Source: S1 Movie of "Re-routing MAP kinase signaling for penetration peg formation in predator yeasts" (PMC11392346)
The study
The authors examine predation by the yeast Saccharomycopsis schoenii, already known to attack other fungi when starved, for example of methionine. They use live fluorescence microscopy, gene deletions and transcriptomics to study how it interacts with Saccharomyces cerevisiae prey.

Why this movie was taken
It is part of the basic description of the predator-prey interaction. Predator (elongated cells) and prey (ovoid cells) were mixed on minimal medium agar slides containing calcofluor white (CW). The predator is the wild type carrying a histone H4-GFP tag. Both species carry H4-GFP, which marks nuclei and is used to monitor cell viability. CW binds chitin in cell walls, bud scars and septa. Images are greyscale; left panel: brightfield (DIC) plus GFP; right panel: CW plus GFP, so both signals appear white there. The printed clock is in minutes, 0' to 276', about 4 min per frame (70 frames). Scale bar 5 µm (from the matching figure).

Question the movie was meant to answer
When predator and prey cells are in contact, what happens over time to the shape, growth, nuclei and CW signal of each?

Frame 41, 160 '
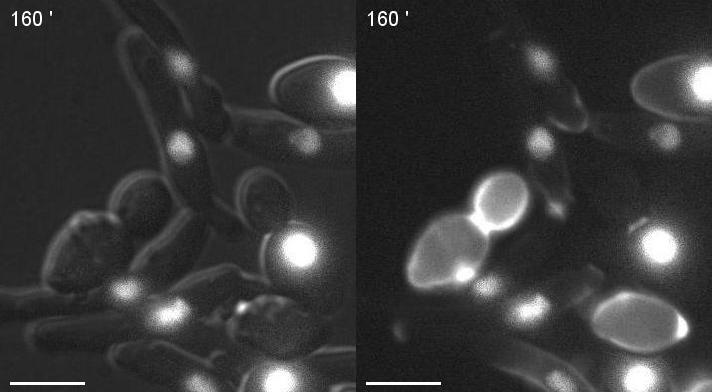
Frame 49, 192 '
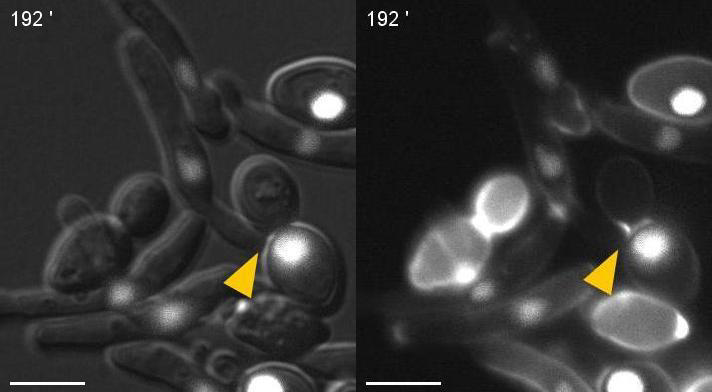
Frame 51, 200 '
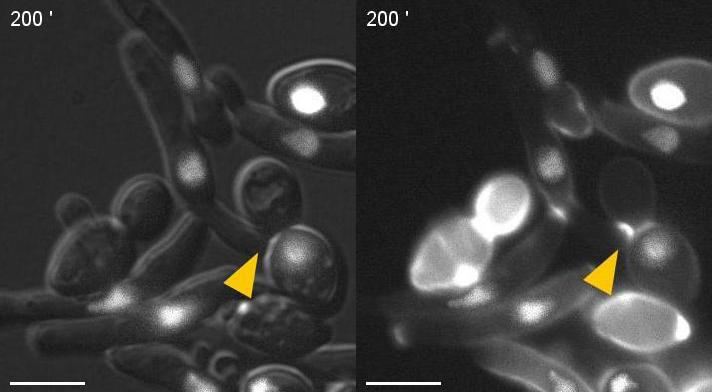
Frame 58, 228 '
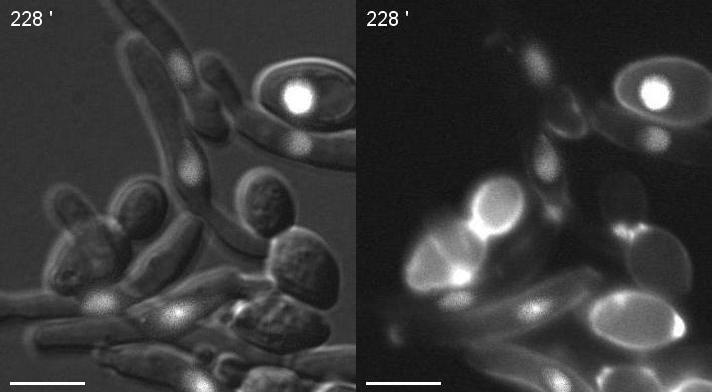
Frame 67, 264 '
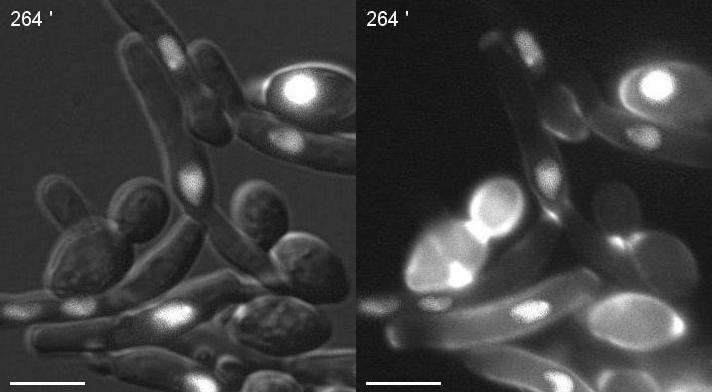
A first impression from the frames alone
New calcofluor lines divide the carcass and the plug changes shape long after the prey lost its nuclei. Frames: the prey's H4-GFP is gone by about 60', yet a faint line crosses the interior from about 160'. By 192-204' lines split the cell into sectors of different brightness, one running from the plug to the finger. The compact plug of 24-60' is larger and notched or lobed by about 236-276'. Inference: a dead cell is unlikely to make new chitin, so late wall material here would be made by the predator. This bears on an open question from the first attack, namely which species makes the plug. The lines could also be folds in the prey wall, or predator wall lying outside the carcass.

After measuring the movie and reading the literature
Lines on dead prey: predator tube passing by
Lines that appear across one killed yeast cell are most likely the side walls of a predator tube growing past it, as the authors' Figure 2 legend indicates, and not new walls dividing the dead cell, but the movie has no depth stack to prove it.

The deciding test, a depth stack, does not exist for this movie, and the focus test used in its place was mixed. What follows concerns one carcass.

A prey mother cell is pierced at about 20-24' and its nuclear signal is gone by about 60'. The first reader saw lines cross it from about 160' and asked whether the predator was building wall inside it.

The lines are real. On frames aligned to the carcass, line contrast is near zero through frame 35, a few percent before frame 48, and 9-29% near the finger afterwards. There are two, about 1.5 µm apart, leading to the two sides of the finger.

The DIC channel shows what they follow. A rounded front is near the plug at about 92-108', reaches the far rim around 140-152' and emerges as the finger at about 160'. Off the central axis, a moving-front search beat all 100 frame-shuffled controls; on the axis it was weaker, p = 0.04. So the lines look like side walls of a growing tube, by inference a predator's, and not partitions.

Inside or outside? The main line is strongest when the plug is blurred (rho -0.76; -0.85 allowing for brightness) and when the rim and the attached daughter's edge are less sharp. The fainter line goes the other way (+0.72), as does a control position between the lines (+0.61), so its depth is unknown. One rim measure also disagreed. The authors' Fig 2 legend says a predator cell grew underneath this very prey cell and was not further growth of the peg; Fig 2D shows the lines unlabelled. A peg growing through still fits some features: the lines meet at the plug, and the DIC rim fades more at the finger base than on the flank. I give that 17-18%.

The plug's late change is mostly optical. Its area does not grow relative to the brightening carcass and its notch tracks focus (rho -0.85), leaving at most a small real change. Who makes the plug is largely answered in the paper: free predator pegs stain with calcofluor without prey.

By eye, none of 6 other carcasses in S1 and S2 shows the lines. An automated check failed its own positive control, so this absence is weak. S3 to S5 were seen only in overview.

Conclusion: a true observation whose likely cause the source paper names. The small remainder is that the unlabelled lines match that tube. A z-stack or a predator with a labelled membrane would settle it.

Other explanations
1. The peg itself resumed growth, crossed the carcass and broke out (about 18%). For: lines meet at the plug; no nucleus seen in the finger by 276'; DIC rim at the finger base fades from 3.06 to 1.43 times background while the flank fades from 2.68 to 1.97; the second line is not shown to be off the plug's plane. A tube slanting through the cell would also put part of it out of the plug's focus. Against: the authors' denial for this cell and their statement that no peg outgrew (n = 29 events); main-line focal offset; not seen in 6 other carcasses. CW rim loss spans 80-150 degrees, wider than the finger, so it does not show break-out.
2. Folds in the shrinking prey wall (about 4%). Against: a moving rounded front and paired lines continuous with the finger.
3. New chitin cross-walls inside the carcass (about 2%). Against: same evidence.
4. Pure focus or display artefact (about 1% for the lines); focus is, however, the main reason the plug looks lobed.

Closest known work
PMC11392346 (opened; source, nearest): same cell and movie; reports the predator cell growing under the carcass and the chitin-rich predator peg. What is left as new: only that the unlabelled lines match that tube's walls and follow a DIC front, in 1 carcass.
PMC6508603 (opened by keyword): haustoria-like pegs in Saccharomycopsis; no tube across a carcass in the passages returned.
PMC13608737 (opened by keyword; review): chitin-rich pegs in S. schoenii; invasive hyphae only for other organisms in general.
PMC12857228 (opened by keyword): prey wall chitin and predation efficiency; no tube or lines in the passages returned.
PMC6175896 (seen in search, not opened): S. schoenii kills Candida auris.

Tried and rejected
Plug growth as new chitin: fixed-threshold area rose, relative-threshold area did not, and the plug is saturated. CW rim loss as proof of break-out: too broad and confounded by focus. DIC rim fading as proof of break-out: an underlying tube would do the same. Unshuffled moving-front search: mixed speeds, repeated with shuffles. Automated line detector across 7 carcasses: failed its own injected-line control (for example S1 first mother late 18.8 without and 18.7 with the injected line), so discarded. Focus test on the second line: sign opposite, but so was the between-lines control, so uninformative. Order of work: abstract and introduction were opened with the first pixel check, Results; the focus tests came after reading the authors' explanation and were not blind.

